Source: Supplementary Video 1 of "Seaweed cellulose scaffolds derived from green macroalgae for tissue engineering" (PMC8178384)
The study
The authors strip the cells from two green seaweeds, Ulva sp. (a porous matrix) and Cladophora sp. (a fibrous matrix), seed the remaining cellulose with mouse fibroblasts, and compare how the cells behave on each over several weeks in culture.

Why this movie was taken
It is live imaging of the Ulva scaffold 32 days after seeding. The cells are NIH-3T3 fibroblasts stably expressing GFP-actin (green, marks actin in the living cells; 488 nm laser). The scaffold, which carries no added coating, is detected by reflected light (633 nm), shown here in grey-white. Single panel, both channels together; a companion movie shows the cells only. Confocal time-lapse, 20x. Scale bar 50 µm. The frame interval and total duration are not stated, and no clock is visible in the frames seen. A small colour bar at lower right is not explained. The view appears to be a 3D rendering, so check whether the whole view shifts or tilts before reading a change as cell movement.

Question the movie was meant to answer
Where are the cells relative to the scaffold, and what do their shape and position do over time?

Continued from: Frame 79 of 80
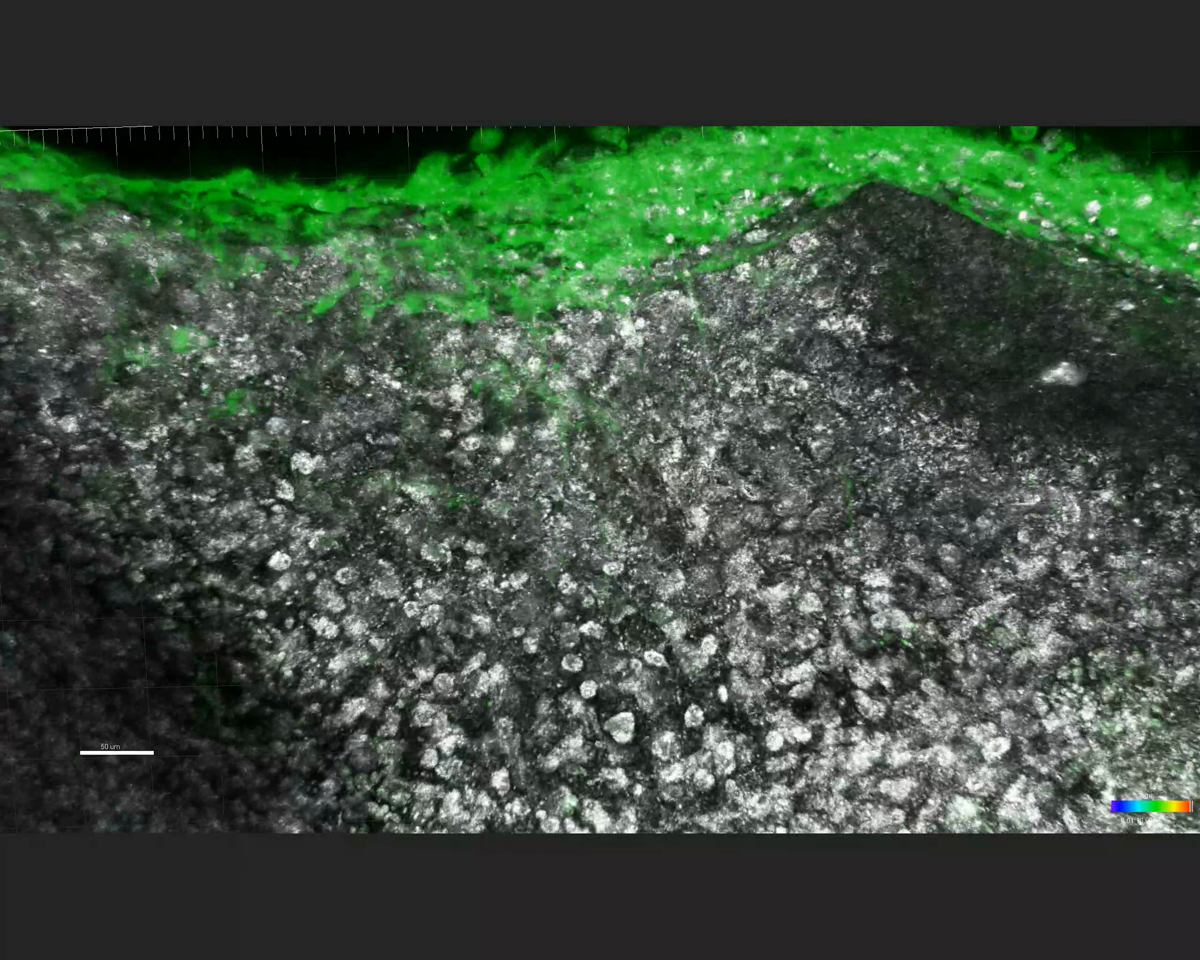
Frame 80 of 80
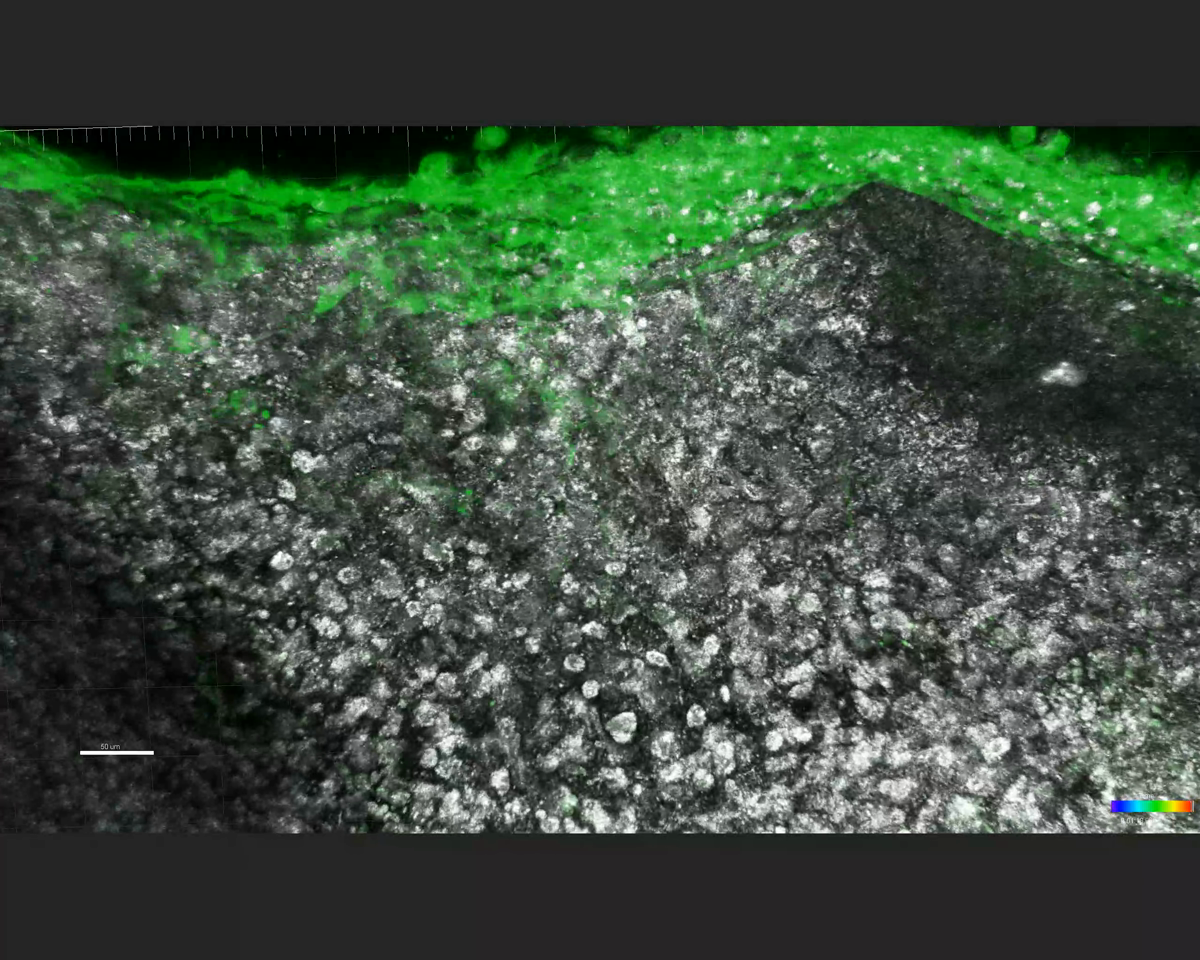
The crawling interior fibroblast advances again in this last single step, its rear moving roughly 15 µm relative to the wall, while the cells of the marginal band stay anchored and landmarks shift by no more than about 1–2 µm. The elongated actin-rich cell at the band's inner border keeps its shape and place.

Elsewhere in the interior, compact GFP-actin spots a few micrometres across appear beside two diffuse patches. The cells-only rendering shows the patches as intact spread cells with dark, nucleus-like centres, and the spots as small rounded bodies next to them. Similar spots came and went in the preceding frames, so transient blebs or shed fragments fit best; actin-rich attachment sites are less likely. The long process and the slender interior process are hard to trace against the reflective wall but are still present in the cells-only rendering, so they have been masked rather than withdrawn.

Outside the band, rounded actin-bearing bodies become smoother and clearer without visible detachment. The movie therefore ends with cells concentrated at the margin, sparser spread cells and long processes over the interior, and at least one cell on the move.

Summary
At day 32, the GFP-actin fibroblasts form a dense, aligned multilayer along the margin of the Ulva cellulose, with sparser, well-spread cells over its interior that wall reflection largely masks. Fibroblasts normally combine adhesion, actin protrusion and actomyosin pulling; on this uncoated matrix they probably use serum proteins and their own secreted matrix. NIH-3T3 cells also adhere to and invade decellularised apple cellulose (PMC4026483). The on-screen counter advances exactly one second per frame, as in the authors' Cladophora movie, so it is probably a software default; times are frame numbers.

In frames 1–11, cells and wall landmarks drift together and the interior cells vanish from view, mostly as the soft sheet changes depth. Over the whole movie, landmarks move about 60 µm. A loosely held round body slides along the margin, creeps back and is gone by frame 37. Between frames 37 and 65 two marginal lobes come apart and then merge into one lump. From about frame 46 the activity is more clearly cellular: a process anchored in the band roughly doubles in length, a slender process grows inward (frames 55–69), and one interior fibroblast crawls about 50 µm in frames 69–79. Band GFP-actin dips by frame 11 and recovers by frame 80.

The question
Largely answered for position, partly for behaviour. The cells lie mainly along the margin in every frame, with sparser spread cells and long processes over the interior (frames 1, 37, 65 and 80). Their depth, on or within the wall material, is not resolved. Margin cells stay elongated, aligned and in place. Early disappearances come with changing wall texture and are probably depth changes, but later process growth and the crawling cell move relative to nearly unchanged wall landmarks, so they are probably real. Division and true detachment are not shown, and no speeds can be calculated.

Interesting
First, the inner border of the thick band changes from a smooth arch (frame 1) to a straight-sided peak (frame 80). The multilayer may be tensioning or folding the cellulose; low confidence, because tilting could do the same. Inhibiting myosin with blebbistatin while tracking wall landmarks in 3D would test this.

Second, interior fibroblasts extend processes of 60–80 µm and at least one crawls nearly parallel to the margin, leading process first and body after. This suggests uncoated Ulva cellulose supports active exploration as well as attachment; moderate to high confidence for the crawling cell, moderate for the processes, because oblique strands entering the volume can seem to grow. Full z-stacks with true time stamps would settle length, depth and speed.

Third, smooth, rounded actin-bearing bodies become prominent on the outer margin (frames 37, 65 and 80); two enclose dark, nucleus-like spaces in the cells-only rendering, and one curls around a reflective body. I am fairly confident that some are rounded cells, but not of their fate: weakly attached, blebbing, dying, dividing or engulfing debris. A nuclear marker, a death dye and imaging of the surrounding medium would distinguish these.

